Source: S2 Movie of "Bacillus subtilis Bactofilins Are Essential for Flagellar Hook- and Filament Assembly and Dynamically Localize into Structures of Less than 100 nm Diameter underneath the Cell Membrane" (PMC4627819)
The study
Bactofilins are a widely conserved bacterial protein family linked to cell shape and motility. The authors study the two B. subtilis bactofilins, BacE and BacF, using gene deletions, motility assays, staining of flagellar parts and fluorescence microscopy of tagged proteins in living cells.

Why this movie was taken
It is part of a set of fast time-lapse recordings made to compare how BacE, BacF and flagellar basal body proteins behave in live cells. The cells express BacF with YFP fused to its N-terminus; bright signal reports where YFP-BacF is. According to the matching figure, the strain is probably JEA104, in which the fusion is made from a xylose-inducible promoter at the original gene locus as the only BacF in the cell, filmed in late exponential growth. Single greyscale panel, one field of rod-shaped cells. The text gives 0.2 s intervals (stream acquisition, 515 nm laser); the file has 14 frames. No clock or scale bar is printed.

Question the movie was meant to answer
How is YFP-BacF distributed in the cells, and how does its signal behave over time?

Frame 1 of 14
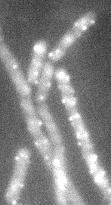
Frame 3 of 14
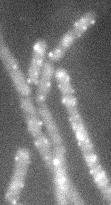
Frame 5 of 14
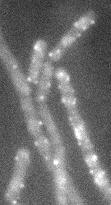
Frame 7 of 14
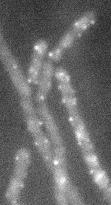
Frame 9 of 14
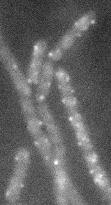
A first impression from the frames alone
A lasting edge site that mobile YFP-BacF visits, leaves and refills, possibly a docking hub. Seen: signal is present at one edge position in frames 1-2, faint in 3-6, sharp in 7, joined by a bright inner patch in 8, sharp again in 9, broad in 10, faint in 11, back in 12, and stretched across the cell in 13. Brighter patches recur beside this position (frames 1, 8, 10, 13) rather than along the whole rod. Inference: a fixed platform may capture and release BacF assemblies. Focal wobble is less likely to explain all of it, because neighbouring edge foci in the same cell do not vary in step. Blinking and unresolved passers-by remain possible.

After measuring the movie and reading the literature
Roaming BacF cluster passes a fixed spot
In one bacterium of a chain, bright signal from the motility protein BacF moves about and passes a faint fixed spot near the cell end, but it comes there no more often than to many other places in the same cell, so the movie gives no evidence of a docking site.

The test the docking claim most needs came out against it. If the edge site were a platform, mobile BacF should reach it more often than other places in the cell. It does not: separate peaks fall on it in 2 of 14 frames, 22% of the cell's pixels score as high or higher, and two of the cell's eight foci score 3. Tests of binding itself (FRAP, sparse tracking, a basal-body label) cannot be run on this file.

BacF is one of two bactofilins required for flagellar hook and filament assembly in this study. What is seen is one edge focus in one cell. It brightens at 5-6 noise SD in frames 7, 9 and 12. It never disappears: its excess over neighbouring edge is positive in all 14 frames. The reader's 'leaves and refills' is therefore a permanent weak focus with added signal. The strongest moving signal is at or beside it in 7 of 14 frames and elsewhere in the other 7.

The added signal appears to come from within the same cell. Between two dips in width that I infer to be cell boundaries, brightness gained at the end is lost from the middle, r = -0.92. Exact alignment in time is the most negative of 14 circular shifts, and the relation survives in unsaturated frames and with other normalisations. Relocation predicts this; blinking at the site does not. The relation depends on where the cell is split. It is weaker in the upper control segment and not found in the lower one, so it is shown in one of three segments. Whether one assembly or several move is untested.

Global refocusing is unlikely, because median contrast of 59 foci is flat over frames 7-9, although two other foci at cell ends rise then. The contrast measure finds 0 of 29 variable foci in static FliG and 23-31% in mobile BacE, so it can detect movement.

The source already states that under 20% of BacF foci move and that a subfraction is mobile beneath the membrane. Fig 6B shows foci that look static, in another chain; Figs 4 and 5 have no time data. The nearest other study opened reports mostly stationary FliM basal bodies with about 5% mobile and proposes capture. The finding is best read as an example of the mobile BacF minority the paper describes, passing a fixed focus. A different focus, at (31-32,64), steps up at frame 9 and stays bright; it is one event with an untested cause.

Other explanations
1. Docking hub that captures and releases BacF: about 5%, lowered after the within-cell test. For: peaks land close to the site in frames 7 and 9, with a merged peak at about (72,117) in frame 12; a uniform independent-frame null gave P(>=3 of 14)=0.005 and P(>=2)=0.049. Against: only 2 of 14 frames count in the strict test, matched or beaten by 22% of cell pixels and beaten by two other foci. Site chosen after viewing. Excess flux at the site is 806 and 470 against about 1900-2840 for the compact mobile spots. FRAP, sparse single-particle tracking and a FliM/FliG label cannot be run on this file.
2. Blinking or brightness change of the fixed focus: about 10%. For: the focus is permanent and the extra signal in frames 7 and 9 is spot-like. Against: signal lost elsewhere in the cell, and moving patches.
3. Focus, drift or noise: about 5%. Against: checks. For: two other end foci rise in frames 7-9.
4. Movement round the circumference, sharp at the mid-plane edge and blurred elsewhere: compatible with the main explanation; sigma 1.25-1.44 px at the edge, about 2.0-2.4 for most inner patches but 1.5-1.6 for several. Inferred.

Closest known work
Nearest: PMC4627819, the source (opened). Same: a mobile minority of BacF among static foci. It shows brief arrests for BacE, not BacF. Left as new: only the description of signal exchange inside one cell; no docking site.
PMC12153297 (opened in passages): FliM basal bodies mostly stationary, about 5% mobile, no subunit exchange by FRAP; immature basal bodies proposed to diffuse and be captured. Different protein.
PMC13649987 (opened in passages): BacR membrane foci, dependent on bactofilin expression, static over 16 s; static and mobile molecules. Different protein.
PMC9103452 (opened in passages): restates static BacF, mobile BacE.
PMC10945521, PMC12448750: abstracts only, other species.

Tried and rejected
Docking hub: tested against every pixel and focus in the same cell and not supported. My first uniform-occupancy null looked significant but ignored site choice, serial dependence and the real path, so I do not rely on it. 'Mobility is confined to particular cells' was dropped as a general claim: of 9 hand-drawn regions, the share of variable pixels is 52%, 39% and 31% in three, 12% in one, and 0-7% in five, a graded range from one field. Raw-site Gaussian fits hit the sigma bound in most frames and were not used; the frame 7 fit at (78,134) also failed. Drift, bleaching and saturation do not explain the signal exchange.

